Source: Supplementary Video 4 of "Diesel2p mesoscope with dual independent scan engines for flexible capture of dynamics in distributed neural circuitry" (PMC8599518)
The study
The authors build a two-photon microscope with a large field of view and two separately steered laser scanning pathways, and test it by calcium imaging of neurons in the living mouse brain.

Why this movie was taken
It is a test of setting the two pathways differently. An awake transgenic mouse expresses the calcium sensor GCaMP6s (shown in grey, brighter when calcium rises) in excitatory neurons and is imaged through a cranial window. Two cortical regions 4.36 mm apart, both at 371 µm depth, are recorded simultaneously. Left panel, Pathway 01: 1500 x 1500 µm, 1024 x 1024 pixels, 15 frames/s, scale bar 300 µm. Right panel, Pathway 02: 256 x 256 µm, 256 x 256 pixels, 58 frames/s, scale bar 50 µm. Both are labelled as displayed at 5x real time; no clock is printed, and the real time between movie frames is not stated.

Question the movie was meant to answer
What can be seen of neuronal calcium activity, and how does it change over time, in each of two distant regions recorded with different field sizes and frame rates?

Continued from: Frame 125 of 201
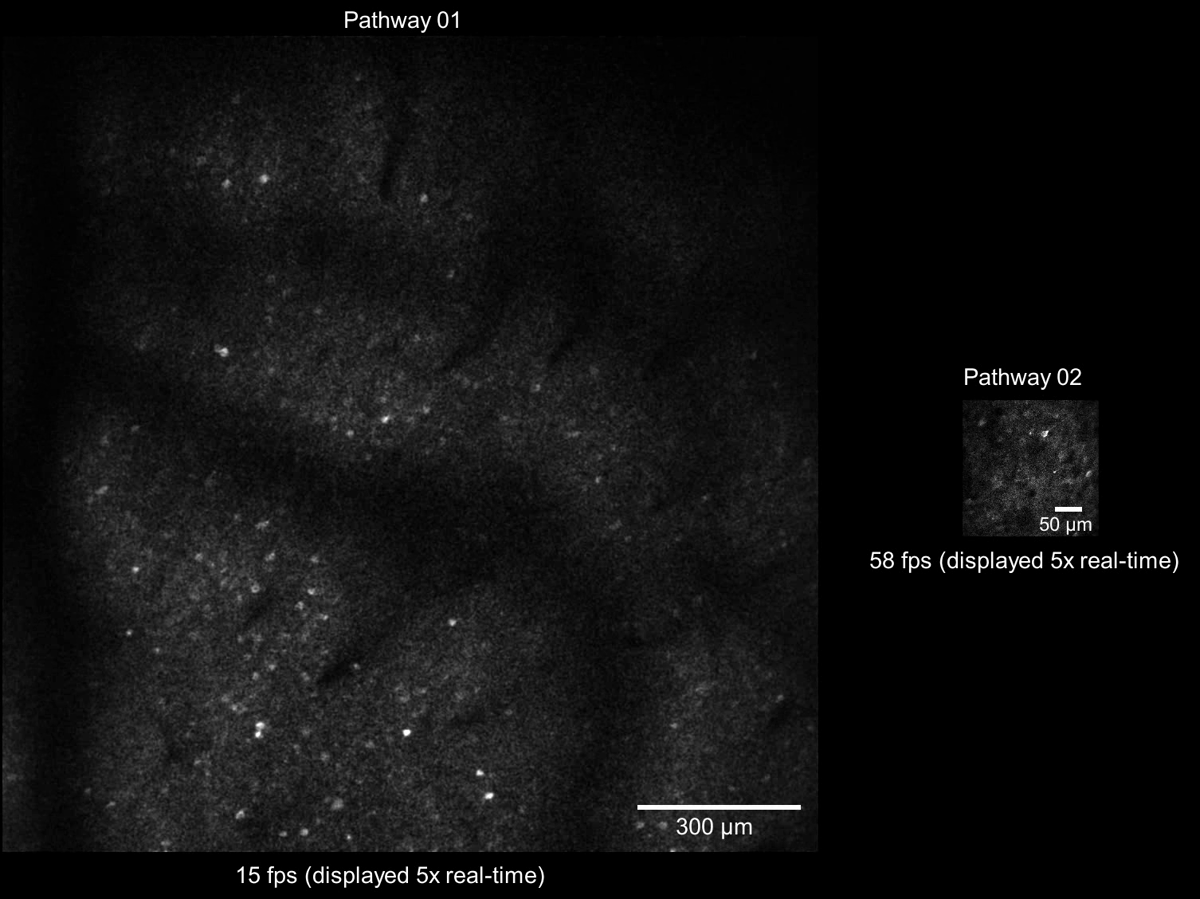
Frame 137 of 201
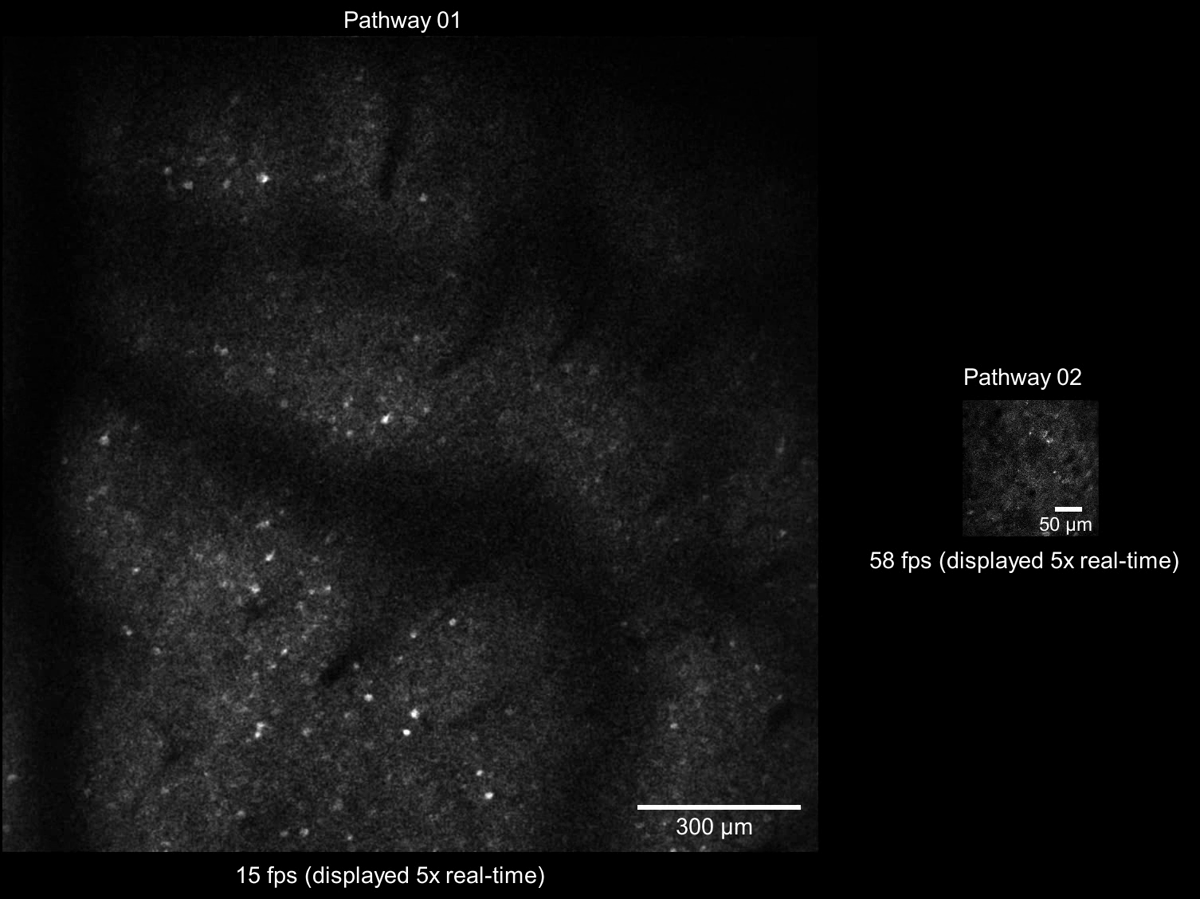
Excitatory neurons in the large region are recruited together late in this interval, as its neuropil rises everywhere. Below the broad vessel shadow, a soma about 40 µm from a cell that has been bright for some time, and another roughly 90 µm from that soma, light up at nearly the same time; the first keeps climbing, fitting a stronger or longer burst. At least four other cells, closer to the shadow or in the upper-edge row, rise within about a frame of them. Neuropil gains 11-15% both above and below the shadow. This clustered onset suggests shared input better than the earlier scattered transients did. Meanwhile the soma above the shadow that recently burst fades, and the lower touching pair weakens as calcium is probably extruded.

In the small region, the long-active soma peaks at the start, then dims steadily. The neuropil dips, swells again midway and falls back, so it rises while that soma is fading and the cell's firing is not tightly locked to the local network. The small region's swell precedes the large region's by a few frames, about the panels' likely offset, so the two could be one shared event.

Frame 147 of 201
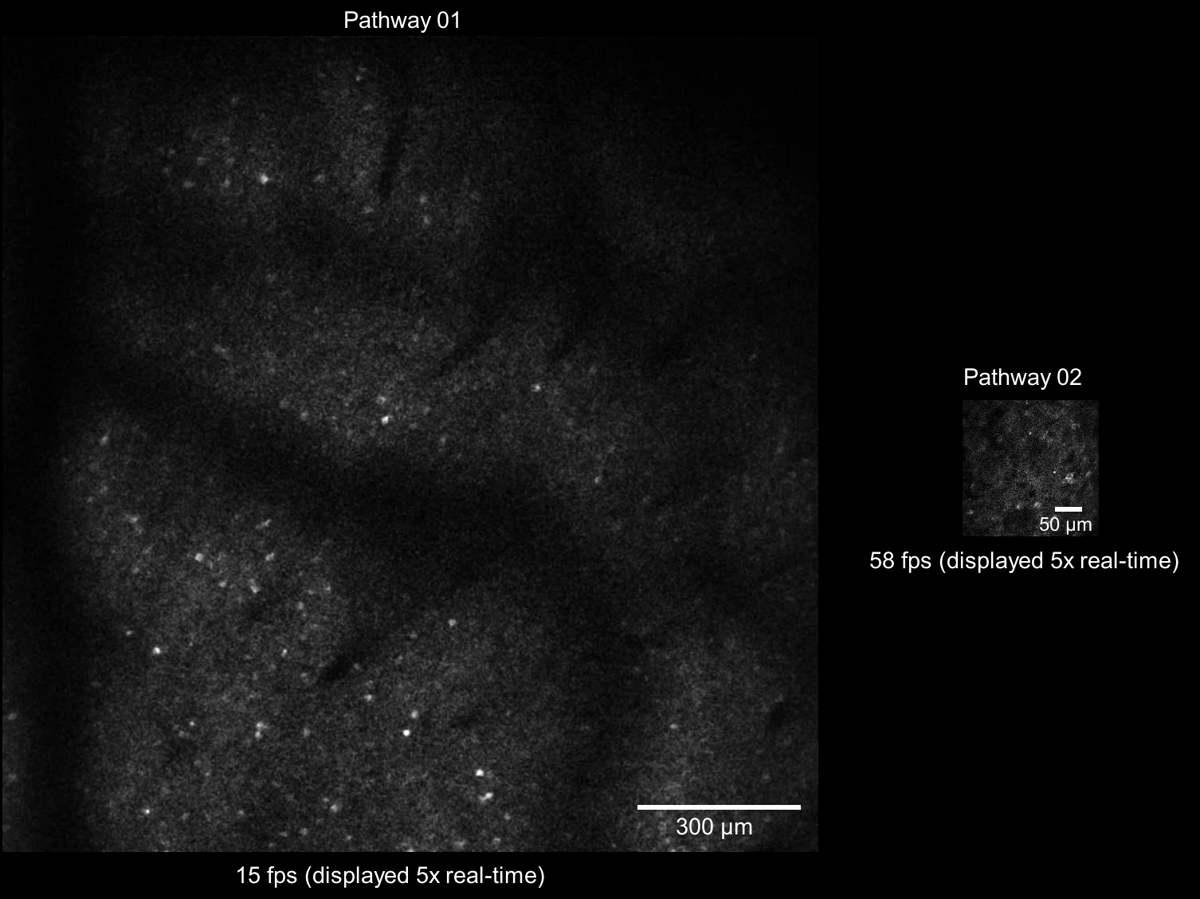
The cells recruited together below the broad vessel shadow begin to fade, and firing passes to other excitatory neurons. In the large region, the two somata that had lit up together each lose about a third of their signal, fitting calcium clearance, while their persistently bright neighbour stays high. As they fade, several somata to their left brighten early; the two strongest, about 295 µm apart, remain bright, probably through continued bursts plus slow GCaMP6s decay. Neuropil below the shadow and the upper-edge row peak early, then weaken. The group onset was therefore a passing volley, not a lasting change of state.

As the neuropil dims, new transients start above the shadow in two somata roughly 285 µm apart. Another soma near the lower edge flares only at the end, which again fits cell-specific input.

In the small region, the long-active soma fades while a probable soma about 100 µm away flares early. As that one weakens, an adjoining cell body lights up, so firing passes between close neighbours. The neuropil swells by about a quarter around this handover, then eases as fainter spots appear. This swell follows the large region's peak on screen, but no single cell pairs clearly across the patches.

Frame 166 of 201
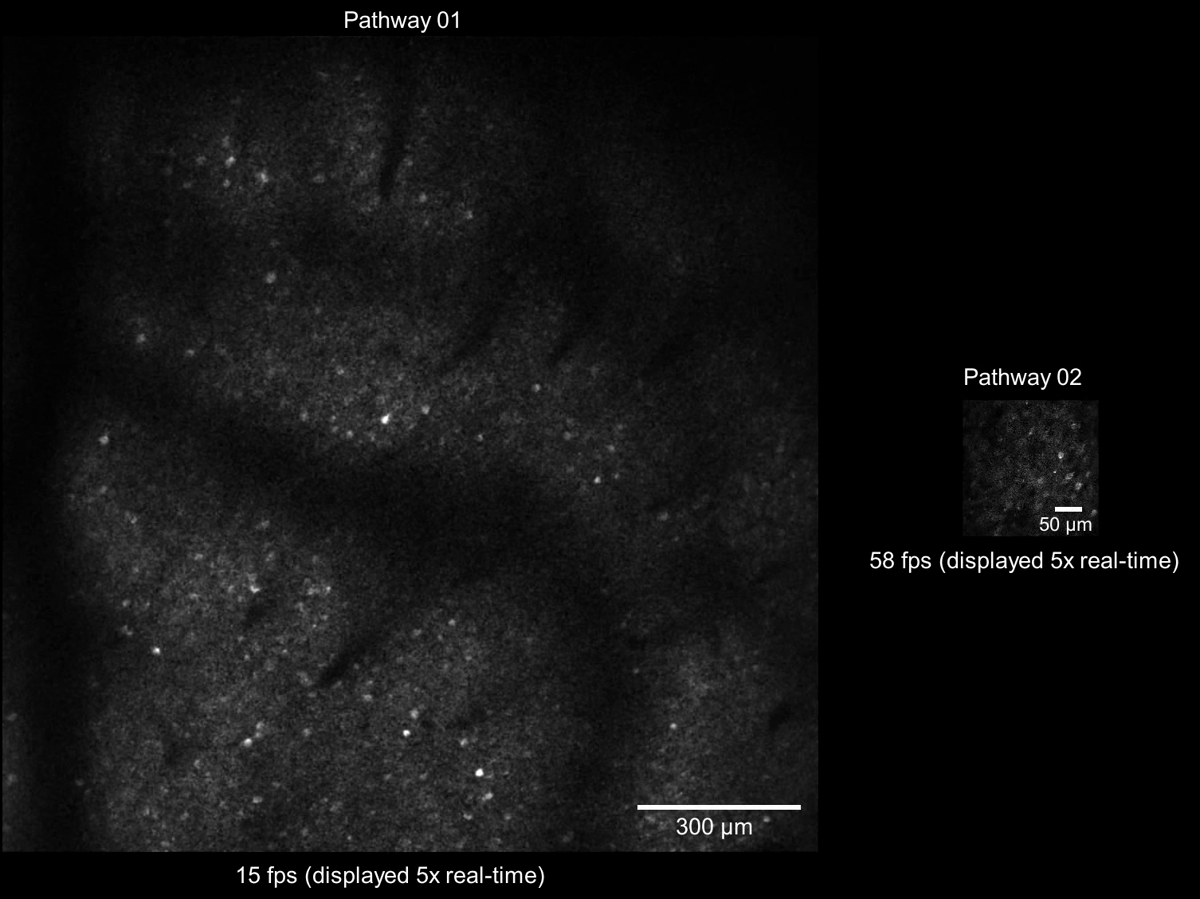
Excitatory neurons in both patches form brief pairings that come apart at different rates, so a shared onset does not mean a shared burst length. In the large region, two somata about 400 µm apart below the broad vessel shadow light up almost together midway. One lies beside the earlier touching pair. Both then decline by about a fifth, fitting a burst followed by calcium clearance. Firing next appears above the shadow in staggered fashion: a cell near the left margin, then a flare in the upper-edge row, then a soma about 230 µm from that flare. The upper-edge flare is one member of the touching pair seen there earlier, now firing without its partner, so those two are separate cells that do not always fire together.

In the small region, two probable somata about 35 µm apart brighten first. One soon fades; the other stays visible to the end, probably through further spikes. Several more cells on that side then glow as the neuropil peaks, and most fade as it falls by about a third. This looks like a brief local recruitment. The large region's neuropil also rises late, by up to 10%, a few frames after the small region's, so a shared modulation is possible.

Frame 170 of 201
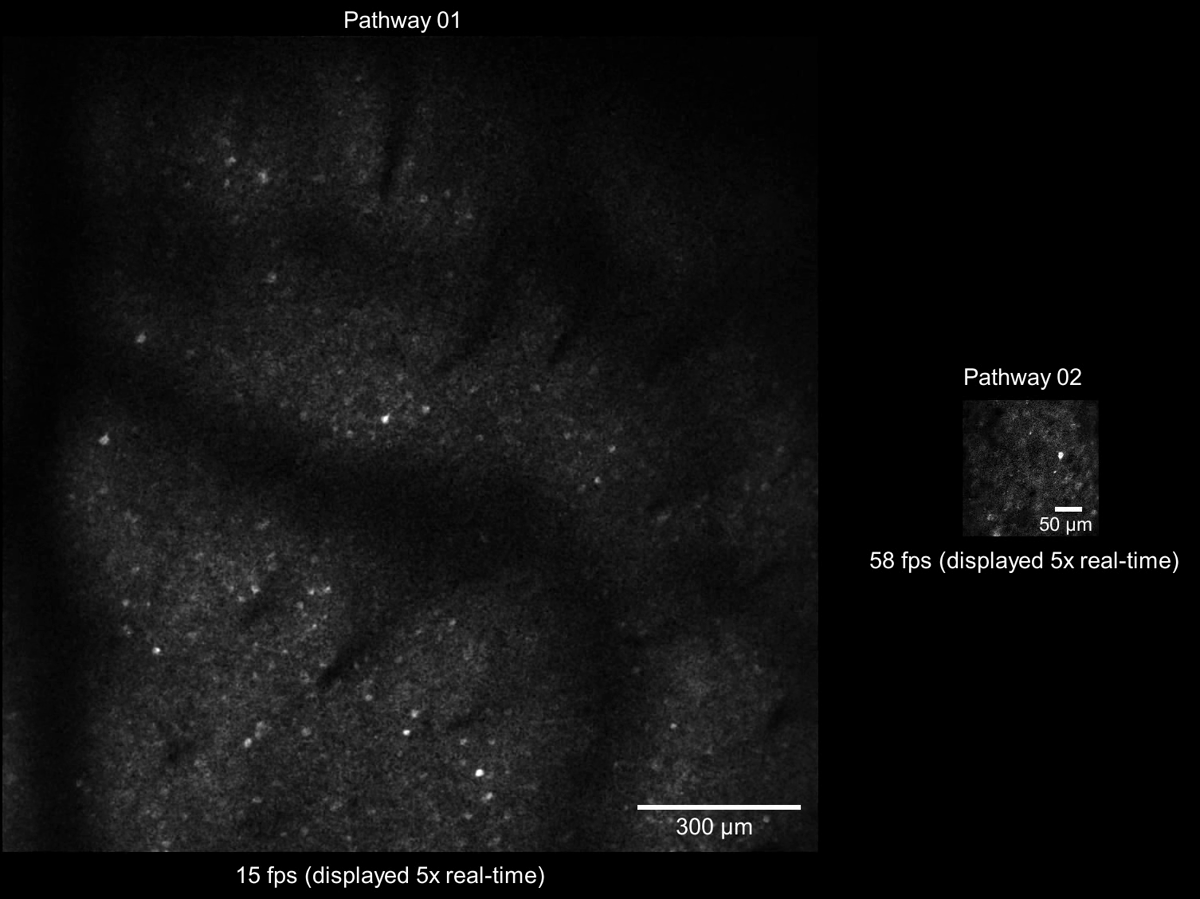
One neuron in the small region escalates into a strong burst while its neighbours drop out. A soma already glowing at the start climbs steeply over the first two frames and then approaches its peak more slowly, probably because repeated spikes bring in calcium faster than it is extruded. Two dimmer somata roughly 40 and 65 µm away, at least one showing the nucleus-sparing ring of GCaMP6s, fade during that climb. The cells therefore part ways within a small neighbourhood, which fits different inputs, though inhibition of the neighbours cannot be excluded. Only at the end does the neuropil brighten modestly, with faint spots in the opposite corner, so any wider recruitment follows this cell's burst.

In the large region, the neuropil and many somata dim progressively, including the upper-edge row and cells above the broad vessel shadow, as firing probably slackens and calcium is cleared. One soma just below the shadow near the left margin instead gains signal. The small region's background has just passed its own trough, so the large region's fall may be the same dip shown a few frames later rather than a sign of separate drive, and a focal shift could add to it.

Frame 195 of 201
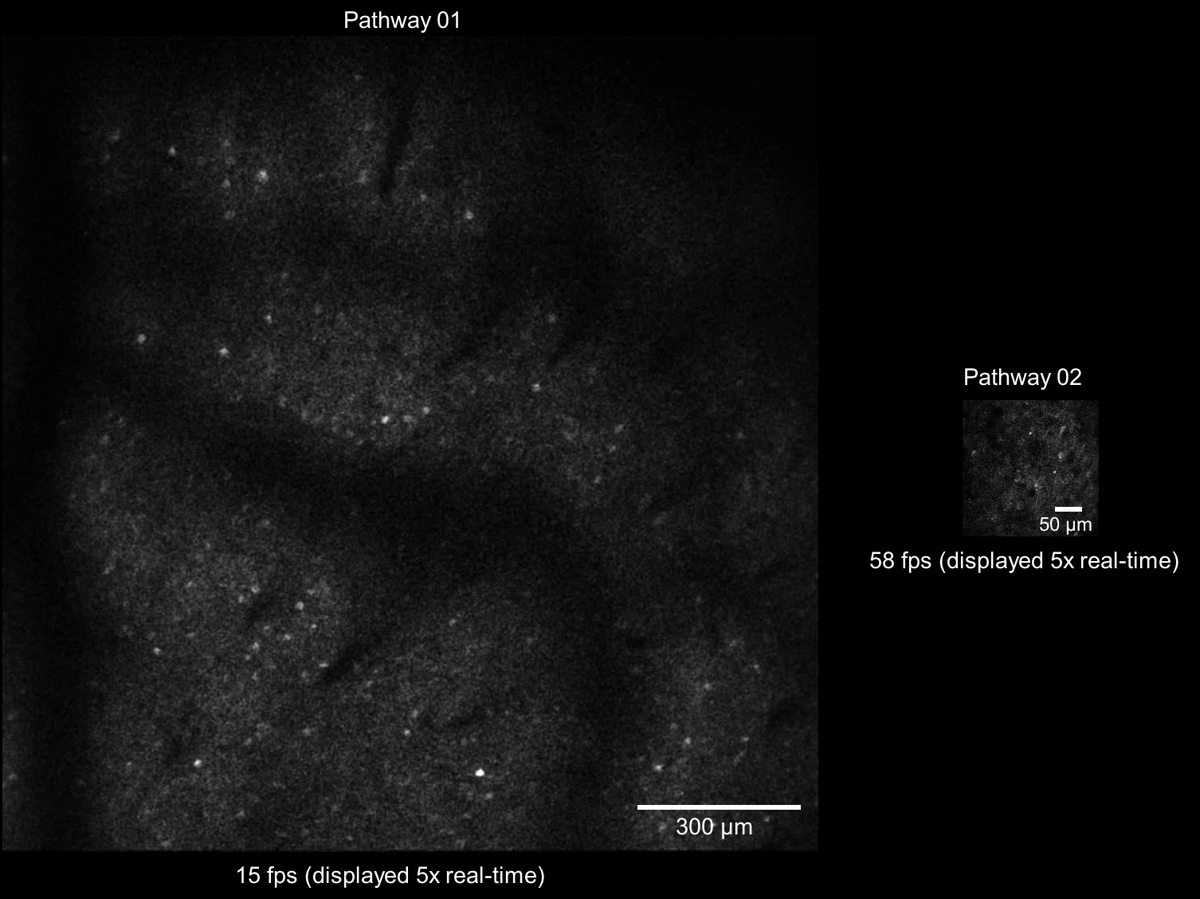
The small region's strong burst declines, and the large region's network swells briefly before firing passes to scattered excitatory neurons. In the small region, the bursting soma holds its bright signal past midway, then falls to about a third of its peak by the end, fitting calcium clearance after prolonged spiking. Another soma gives a short flare late in that decline, and a few small spots remain as the neuropil dims.

In the large region, neuropil brightens early in every part, probably from more axonal and dendritic activity, then declines. Near that peak, a neighbour about 25 µm from the persistently bright soma above the shadow gives a short transient. As the background falls, two somata about 550 µm apart near the upper edge light up. At nearly the same time a lower soma brightens, followed by two far-side cells about 70 µm apart. Another above the shadow flares only at the end.

Background dims in both patches late, so a shared fall in input or arousal is possible, as is a focal shift. The staggered new transients argue against uniform silencing.

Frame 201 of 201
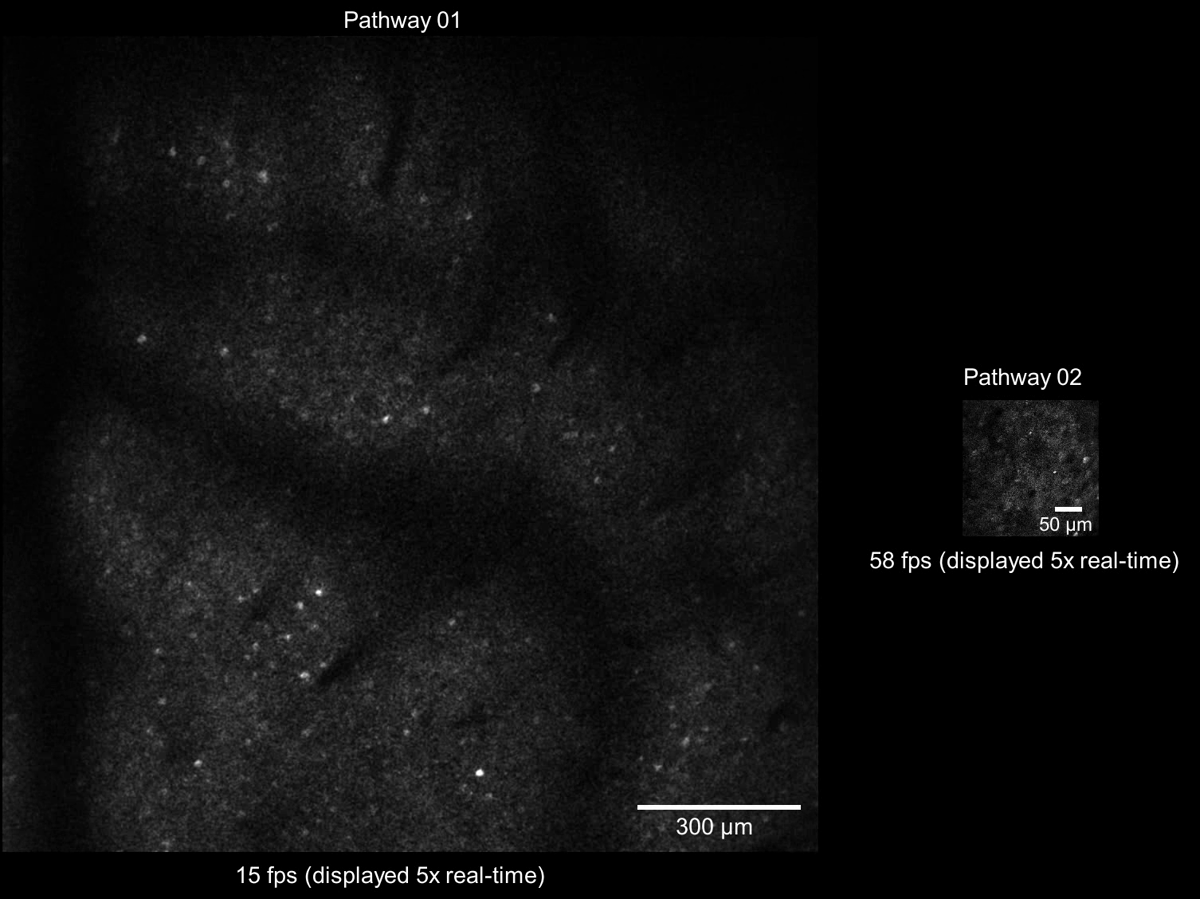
Excitatory neurons start new transients in both patches at nearly the same moment on screen, yet neither network swells lastingly. Midway, a soma below the broad vessel shadow in the large region brightens sharply and stays bright, probably through repeated bursts plus slow GCaMP6s decay; its neighbour about 45 µm away changes little. A second soma, roughly 160 µm from the first, gains only modest signal at the end. One cell above the shadow rises and begins to fade, while others above the shadow and in the lower part dim as calcium is probably cleared.

In the small region, a soma near the edge lights up with the first of these cells and has only begun to weaken by the end. The neuropil brightens by about a third around that onset, then dims, while the large region's background simply falls. Because the panels drift out of step, this match on screen is probably not a true coincidence.

Across the movie, somata turn over almost independently of one another, near or far. The slow backgrounds of the two patches do rise and fall together once a lag of about 3 to 7 frames is allowed for, so cell-specific input appears to ride on a weaker shared modulation.

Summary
Excitatory neurons in two distant patches of awake cortex report their firing through GCaMP6s, which brightens as spikes let calcium in and fades as calcium is pumped out. Real time per movie frame is not given, so times are frame numbers.

Activity was sparse throughout. In the large region roughly ten to three dozen somata stood out at any moment, and the active set kept changing. Cells across the region rose together near frame 48, two below the broad vessel shadow lit together by frame 55, another flared near frame 81, and a group was recruited at frames 135-137, then was fading by 147. In the small region one or a few cells usually dominated, with neuropil peaks near frames 45, 57, 68, 77, 104, 118, 134 and 161 and a long single-cell burst from about frame 167 that had fallen to a third by 195. No soma was truly steady: even the most persistent varied more than twofold. The large region's neuropil rose and fell in all parts together, and its average slid about 15% over the movie, through quieting or bleaching.

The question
The movie clearly shows calcium activity in both regions at once: in the large one, cell-by-cell turnover among many somata (compare frames 1, 55, 81, 137 and 201); in the small one, individual transients, neuropil swells and probable dendrites beside an active soma (frames 66, 98 and 104). Sideways shifts stayed below half a micrometre, so movement in the plane does not explain the turnover.

Individual somata were close to uncorrelated (average about 0.01, near or far), but the slow backgrounds were not independent. At the same displayed frame the two patches show no relation (-0.06), yet if the large region is taken as lagging by about 2.5 frames at the start and 7.5 at the end, the correlation is 0.54, well above chance. The lag is probably a display effect: in the companion movie of overlapping fields, the same tissue appears 3 to 5 frames later, increasingly so, in the 15 frames/s panel. Frame-by-frame matches or divergences between the panels therefore mean little. The shared modulation could be arousal or movement; in other work, neuromodulatory axons carry a state signal coordinated across up to 4 mm of dorsal cortex (PMC10238096). Axial brain movement is not excluded, although two tiny steady specks in the small region vary much less than its neuropil. The movie cannot show spike timing, real durations or any biological benefit of the faster frame rate. Dim cells need not be silent, since a large field makes single spikes harder to detect (PMC8060029).

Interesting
First, two lower somata about 45 µm apart rose together twice, near frames 26-28 and at frame 118, but around frame 147 only one rose. They may share an input without being bound to it. I am confident of the pattern, unsure of the cause. Longer recording with paired stimulation would test a connection.

Second, one small-region neuron brightened with local neuropil at frames 96-97 and 125-127 and fell with it by 109, yet was fading when neuropil rose at 133. It could be loosely coupled to its local population. Confidence is low, with so few events. Neuropil subtraction, shuffled controls and single-cell photostimulation would test this.

Third, scattered large-region somata rose within one or two frames of each other near frames 48, 102 and 135, the first and last with neuropil across the region. These could be transient assemblies sharing input. Confidence is good for co-activation, low for assemblies. Recurrence of the same members above chance, with pupil and running tracked, would support them.

